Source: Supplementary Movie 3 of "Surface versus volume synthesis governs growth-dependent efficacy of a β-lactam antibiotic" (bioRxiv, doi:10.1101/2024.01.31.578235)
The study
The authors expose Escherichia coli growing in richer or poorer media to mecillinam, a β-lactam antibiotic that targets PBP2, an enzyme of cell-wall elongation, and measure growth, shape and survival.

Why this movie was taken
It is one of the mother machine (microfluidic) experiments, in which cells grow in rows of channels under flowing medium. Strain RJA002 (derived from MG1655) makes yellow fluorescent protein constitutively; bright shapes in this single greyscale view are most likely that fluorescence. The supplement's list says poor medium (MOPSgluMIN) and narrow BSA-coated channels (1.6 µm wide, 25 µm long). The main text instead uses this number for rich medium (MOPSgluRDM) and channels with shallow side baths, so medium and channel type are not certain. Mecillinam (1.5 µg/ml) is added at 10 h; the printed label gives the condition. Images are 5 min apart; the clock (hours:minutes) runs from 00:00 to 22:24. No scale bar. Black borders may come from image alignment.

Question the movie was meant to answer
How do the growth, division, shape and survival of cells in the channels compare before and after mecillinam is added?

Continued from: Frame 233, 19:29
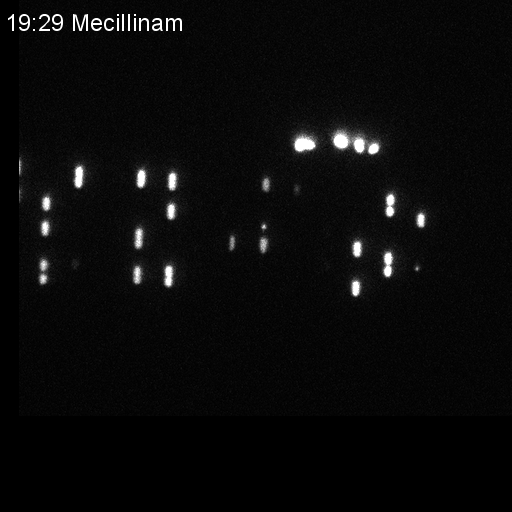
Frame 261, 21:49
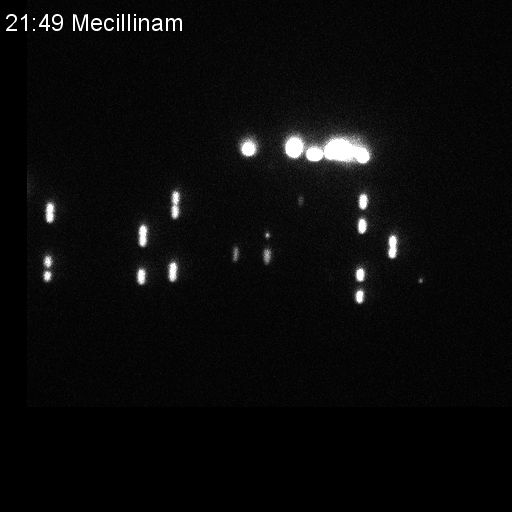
The *E. coli* inside the channels keep a growth-division cycle, now about 11.3–11.5 h into mecillinam, but a slower one than before the drug. In the channel third from the survivor's side, two cells lengthen, constrict and become four near-equal cells by 21:04. In the next channel, a deep sister separated by about 19:45 is constricted again by 21:49. Deep cells in four channels lengthen with doubling times of roughly 2.4–3.3 h, and those in the third channel more slowly still. Septation nevertheless follows growth, and cell width no longer increases, so division, probably helped by confinement, limits cell size despite blocked PBP2.

I see no new lysis, yet the channels become emptier, because bright outer cells depart faster than division replaces them. The survivor, which had barely lengthened, leaves about 21:00. The outer dimmed sister disappears between 20:34 and 20:39, probably carried out, while the inner one still has not regrown.

The row at the mouths rebuilds into a bright, broad mass, probably by growth and capture. An isolated body that settles beside it by 20:09 enlarges smoothly, roughly doubling its bright area to about twice the width of a channel cell. Freed of channel walls it is probably swelling, although saturation and glare exaggerate its size.

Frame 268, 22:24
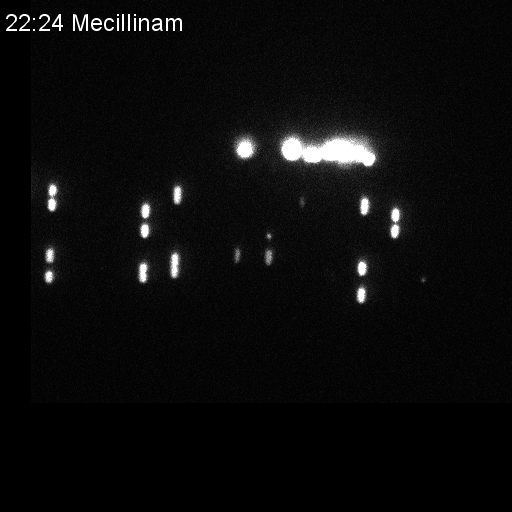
The *E. coli* in the channels still grow and divide about 11.8–12.1 h into mecillinam, so PBP2 inhibition has reshaped this population without stopping proliferation. Joined outer cells in three channels become clearly separate sisters, all bright and nearly equal. One is the deep sister that had separated by about 19:45, giving it a cycle of about 2.6 h. Two deep cells in neighbouring channels lengthen roughly 1.3-fold and develop waists. FtsZ-directed septation therefore probably still limits cell size.

I see no new lysis. The damaged inner sister neither regrows nor recovers, consistent with lasting envelope failure, but it is rare here. Two channels lose a bright outer cell between 21:59 and 22:09; as one goes, the mouth row extends just above it, suggesting capture.

The bodies outside remain much broader than channel cells, and the isolated one enlarges a further 1.3-fold in area, to about 2.5 times a channel cell's width. Steady enlargement supports swelling outside the channels, although saturation still prevents a true size. Overall, expulsion rather than killing appears to explain most of the emptying.

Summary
*E. coli* keeps its rod shape by coordinating PBP2-dependent side-wall synthesis with FtsZ-directed septation. Here the cells left a lag at about 2–3 h as YFP brightened. By 08:00 they were slim rods in chains doubling roughly every 95–115 minutes, which suits poor medium better than rich. The mecillinam label appears between 10:20 and 10:34. Shape changed little at first, probably because the existing wall preserved it; width then rose about 12% by 13:09 and 20% by 14:09, and levelled near 27% after 15:00, while median length barely changed. Mass growth and septation continued to 22:24, but more slowly: median single-cell doubling went from about 2.3 h before the drug to about 3 h late in treatment. At four sites cells abruptly lost YFP under the drug: a long cell shrank at 11:49, two sisters dimmed at 15:34–15:44, and cells faded to remnants from 16:44 and 17:24. Most emptying came from outward sliding and expulsion, which began before treatment. Some escaped cells collected at the mouths; flow removed most of that cluster by 19:29, and it later rebuilt.

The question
The movie answers this partly. Before mecillinam, cells grow and divide as slim rods (09:50). Under the drug they become plumper but still divide: roughly equal pairs appear at 15:29, 17:44 and 22:24, with deep cells dividing about every 2–4 h. Shape therefore changes more than proliferation. Survival is less clear. Bright, dividing cells persist about 12 h into treatment, and probable lysis is rare, but cells leave between frames and their fate is unknown. One drug-free cell also lost about 40% of its YFP at 07:20, so not every leak is due to mecillinam. Channel spacing matches the study's narrow-channel movie in rich medium, where channels fill within about 1.5 h rather than several, so narrow channels and poor medium are likelier here. Cell numbers are small, and there is no untreated control over the later hours.

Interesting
First, three of the four YFP-loss sites involved cells that were constricting or had just separated, one with a bleb at its pole. A fourth dividing cell shed a speck at 18:19–18:24 but kept its YFP. Septation may expose a weakened wall. My confidence is moderate to low, since most cells were dividing anyway. Propidium iodide with FtsZ and membrane markers could time the failure.

Second, bodies outside the channels look much larger than channel cells, and the isolated one triples its bright area between 20:09 and 22:24. In the study's wider side-bath channels in rich medium, treated cells swell several-fold and nearly all disappear. Walls may therefore limit swelling here, although these cells stay slimmer than treated cells in the rich-medium narrow channels, so slow growth and division probably contribute too. My confidence is moderate; saturation exaggerates size. Poor medium in wide channels, with membrane staining and shorter exposures, would separate the causes.

Third, a faint cell stays in place from the start to 22:24 without growing, its YFP falling by about half. Non-growing cells may resist wall damage because they insert little new wall, or this one may already be dead. I am fairly sure of the lack of growth, but not of viability. Removing the drug and watching for regrowth, with a viability dye, would distinguish them.

